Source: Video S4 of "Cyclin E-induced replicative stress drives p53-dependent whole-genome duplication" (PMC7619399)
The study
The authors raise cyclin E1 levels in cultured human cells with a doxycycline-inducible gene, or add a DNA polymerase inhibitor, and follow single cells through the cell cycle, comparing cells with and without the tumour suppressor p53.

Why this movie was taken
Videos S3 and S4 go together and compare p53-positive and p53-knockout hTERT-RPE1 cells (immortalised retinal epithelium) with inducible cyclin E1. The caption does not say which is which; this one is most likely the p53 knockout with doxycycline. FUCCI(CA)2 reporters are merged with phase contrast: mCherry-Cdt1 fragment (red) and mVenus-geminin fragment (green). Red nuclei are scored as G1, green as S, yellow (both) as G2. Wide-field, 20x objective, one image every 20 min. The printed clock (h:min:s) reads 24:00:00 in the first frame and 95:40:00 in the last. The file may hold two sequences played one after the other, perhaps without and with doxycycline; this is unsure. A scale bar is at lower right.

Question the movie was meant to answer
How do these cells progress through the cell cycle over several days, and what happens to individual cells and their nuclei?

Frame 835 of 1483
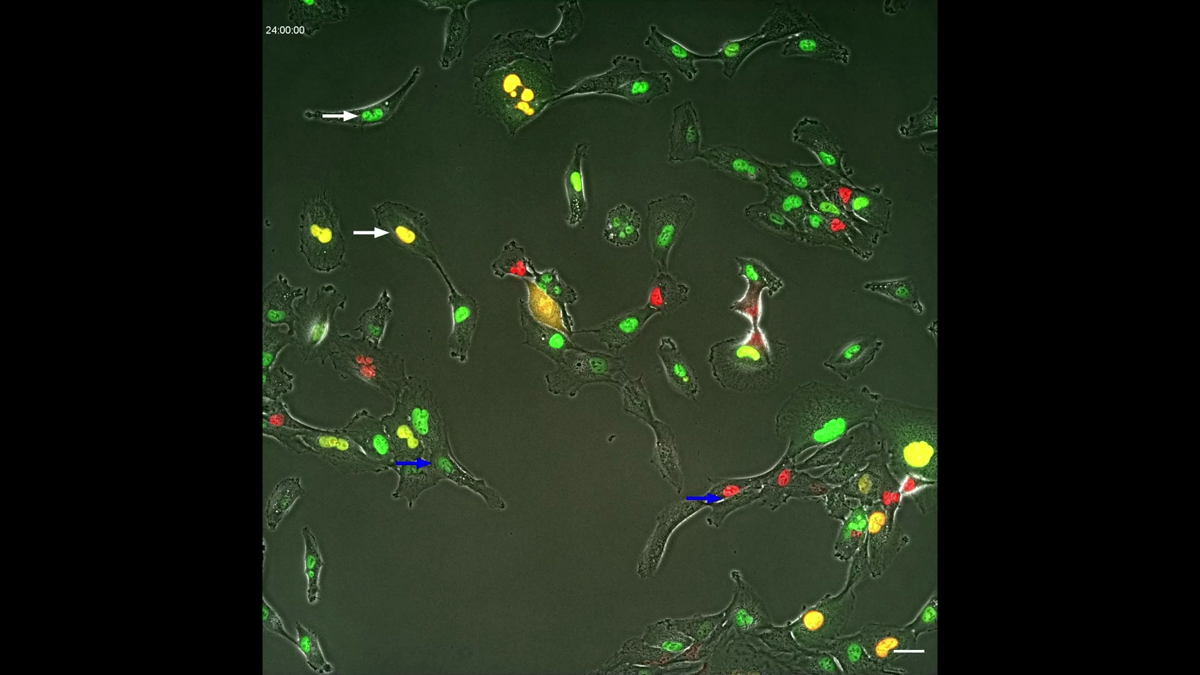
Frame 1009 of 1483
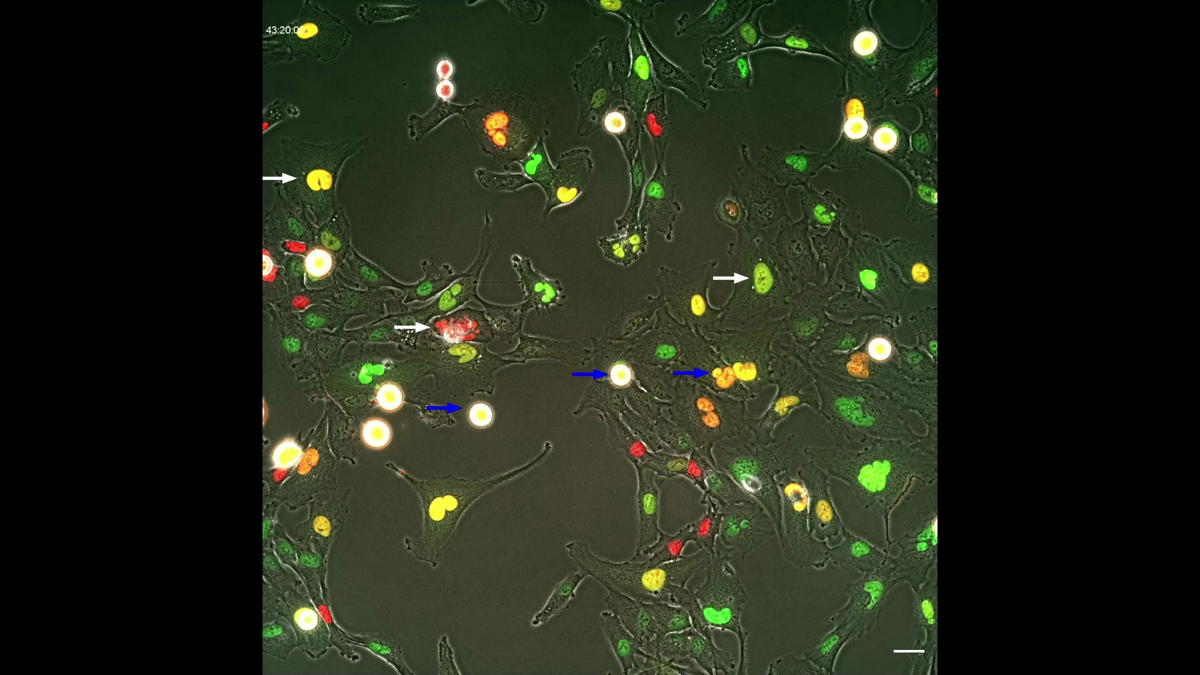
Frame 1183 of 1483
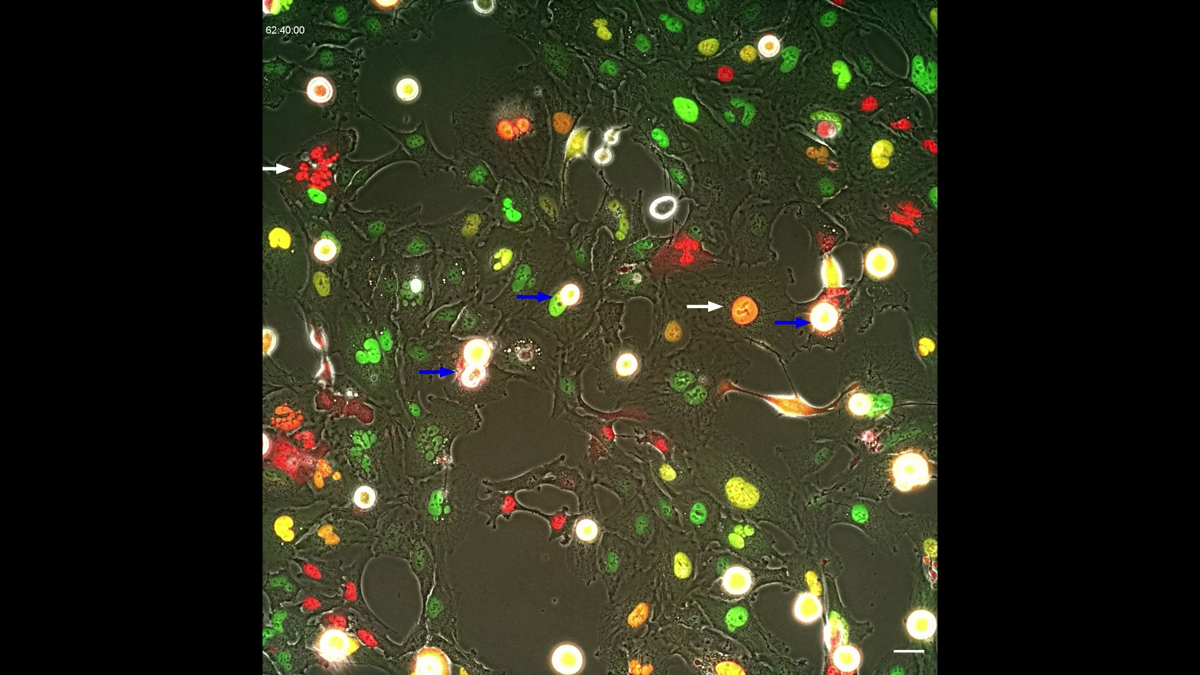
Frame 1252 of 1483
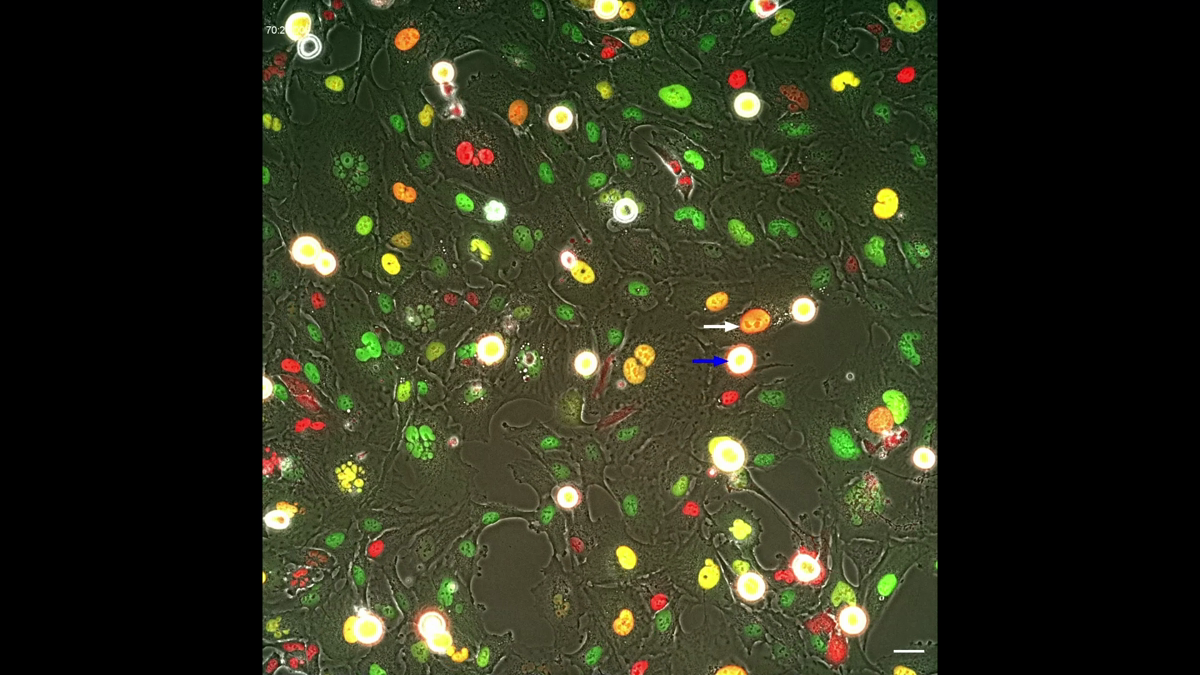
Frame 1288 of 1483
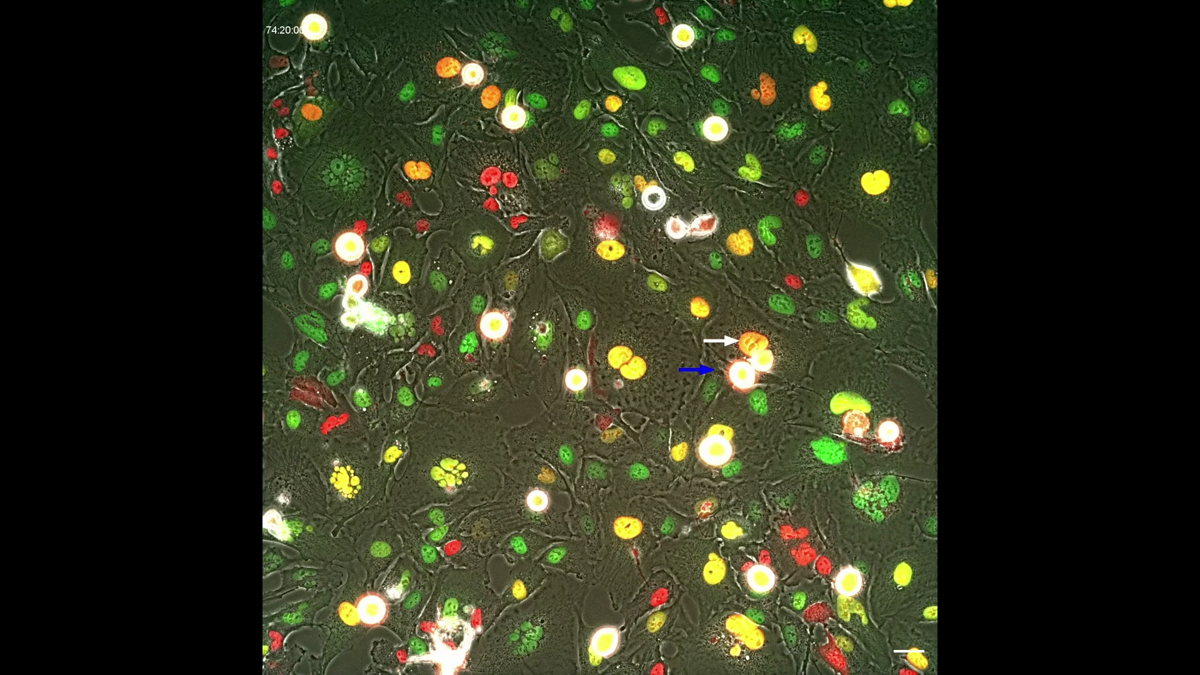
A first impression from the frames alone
Geminin falls and returns over about 70 h in one unrounded cell while Cdt1 never drops. Seen: the nucleus is double-positive at 24 h, drifts steadily toward Cdt1, is almost Cdt1-only from about 69 to 80 h, then regains geminin to near parity by 92-95 h. The cell is never seen round and the lobes persist. Established: APC/C destroys geminin, and CRL4-Cdt2 destroys the Cdt1 fragment at replicating DNA. Inference: APC/C-Cdh1 may have turned on and off slowly without mitosis and without an obvious S phase. That would be an APC/C oscillation uncoupled from replication, not a standard bypass followed by endoreplication. If licensing-competent G1 was reached, the return to G2-like status without Cdt1 loss is unexplained. A slow change in geminin synthesis is an alternative.

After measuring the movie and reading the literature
Geminin vanishes and returns while Cdt1 stays on
In one p53-lacking cell with forced cyclin E, a protein marker of S/G2 slowly disappeared and then came back, while the marker that should vanish during DNA copying stayed on and the cell never rounded up to divide.

The APC/C reading was not tested: the movie has no APC/C, CDK, PCNA, EdU or DNA signal. What was tested is the trajectory, and it is real in one cell.

It is a flat p53-knockout cell with forced cyclin E, already carrying a three-lobed nucleus at 24 h. I followed it through all 216 images at full time resolution. Geminin drops in a first step around 34-39 h, a size I trust less because the mask then often touched a neighbour. It falls again from about 57 h, is near zero from 68 to 77 h, and is back at its starting level by about 92 h. The Cdt1 fragment drifts down by about a fifth over three days, with no dip. Clipping is low at 66-84 h, but early and late clipping could hide modest changes. The cell never rounds. Separate lobes agree at the three times measured, all in the return. The field does not share the change; an abrupt background step at 66 h, probably a medium change, comes after the final fall began and about 11 h before the return.

By the usual reading of this reporter the cell left a G2-like state, sat in a G1-like state and came back without a detectable S phase. Cdt1 loss is visible elsewhere: 17 of 55 automatic events in this culture, not each checked, and two tracks in other movies by eye. The return limb alone was clear in one multinucleate cluster emerging from a failed mitosis; two further cells are ambiguous, one because its Cdt1 rose as well. In the p53-positive movie one cell lost about three quarters of its geminin and regained it with Cdt1 steady; geminin then fell again, and at 54-58 h Cdt1 dropped by about half as the nucleus turned green. No other movie showed the full pattern.

The most likely cause, by inference, is slow APC/C-Cdh1 activation, then inactivation by cyclin E-CDK2 with too few licensed origins; reduced licensing is reported here and in other RPE1 cells. Replication with an undestroyed Cdt1 reporter, or altered geminin synthesis, cannot be excluded.

The paper reports slow geminin loss without mitosis, and incomplete loss ending in S phase with Cdt1 destruction. It says bypass is almost, not wholly, suppressed without p53. Its transition tables have no class for this cell, and one trace in Fig S4D dips and recovers slightly. I could not see the main figures. What is left as new is one complete trajectory with partial support, in a cell already badly abnormal.

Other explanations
1. Replication occurred but the Cdt1 reporter was not destroyed (CRL4-Cdt2 fault, slight or partial replication, reporter in excess). About 22%. For: the nucleus is very bright in Cdt1 and damaged. Against: no dip and no area increase. Not excluded.
2. Change in geminin synthesis, APC/C not cycling. About 17%. For: the fall is far slower than the p53-positive bypass half-time of 261 min, and stepped. Against: Cdt1, from the same reporter system, barely changes, and geminin reaches zero. Not excluded.
3. Medium renewal as the main trigger. About 7%. For: Methods say medium was renewed every 2-3 days, and the phase step at 66 h looks like it (inferred). Against: the final fall began by about 58 h, the return about 11 h after the step, and neighbours did not change together.
4. Ordinary late S phase entry, Cdt1 loss after the movie ends. About 5%. For: some overlap before Cdt1 falls is normal (S1 tracks 105 and 192). Against: overlap here lasts about 16 h with Cdt1 still high.
5. Focus, exposure, scaling or track swap. About 2%: continuous tiles, stable Cdt1, stable neighbours.
6. Hidden mitosis. About 2%: no rounding in 216 images.

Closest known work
Nearest opened: PMC7619399 (source). Same: slow geminin loss without mitosis under cyclin E, sometimes incomplete. Left as new: 1 p53-null cell in which geminin reaches zero and returns with Cdt1 kept.
PMC5418196 (opened, passages): G2 exit by APC/C-Cdh1 after DNA damage, p53- and p21-dependent and terminal; here p53 is absent and geminin returns.
PMC8860095 (opened, passages): excess cyclin E leaves RPE1 cells underlicensed; supports the mechanism; the passages read show no geminin return without S phase.
PMC3474755 (not opened; abstract): emi1 loss activates APC/C-Cdh1 and causes rereplication.
PMC7576148 (not opened; abstract): altered G1 signalling order without CDK4/6 activity.
PMC10911285 (not opened; abstract): model of mitotic kinase oscillation and cell-cycle latches.
Six searches gave no match; this is a limited search.

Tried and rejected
- Field-wide green drift or exposure change: rejected.
- Automatic counts of geminin rises from red, with Cdt1 kept at 0.8 or more of start: S4 + dox 26 of 55, S3 + dox 2 of 9, S1 + dox 5 of 5, S6 + dox 2 of 5, S5 knockout 3 of 9, S5 wild type 1 of 10. These are not real frequencies: those viewed were mostly G2 cells turning yellow, rounded neighbours or swaps. Not all were checked by eye, including S1 tracks 117 and 143 (geminin never near zero).
- S1 tracks 105 and 192: overlap at normal S entry. S3 track 21: no deep fall. S5 track 64: neighbour swap. S6 track 99: a passing green object; turns orange only in the last images, too late to judge.
- First tracking run gave no output; redone.

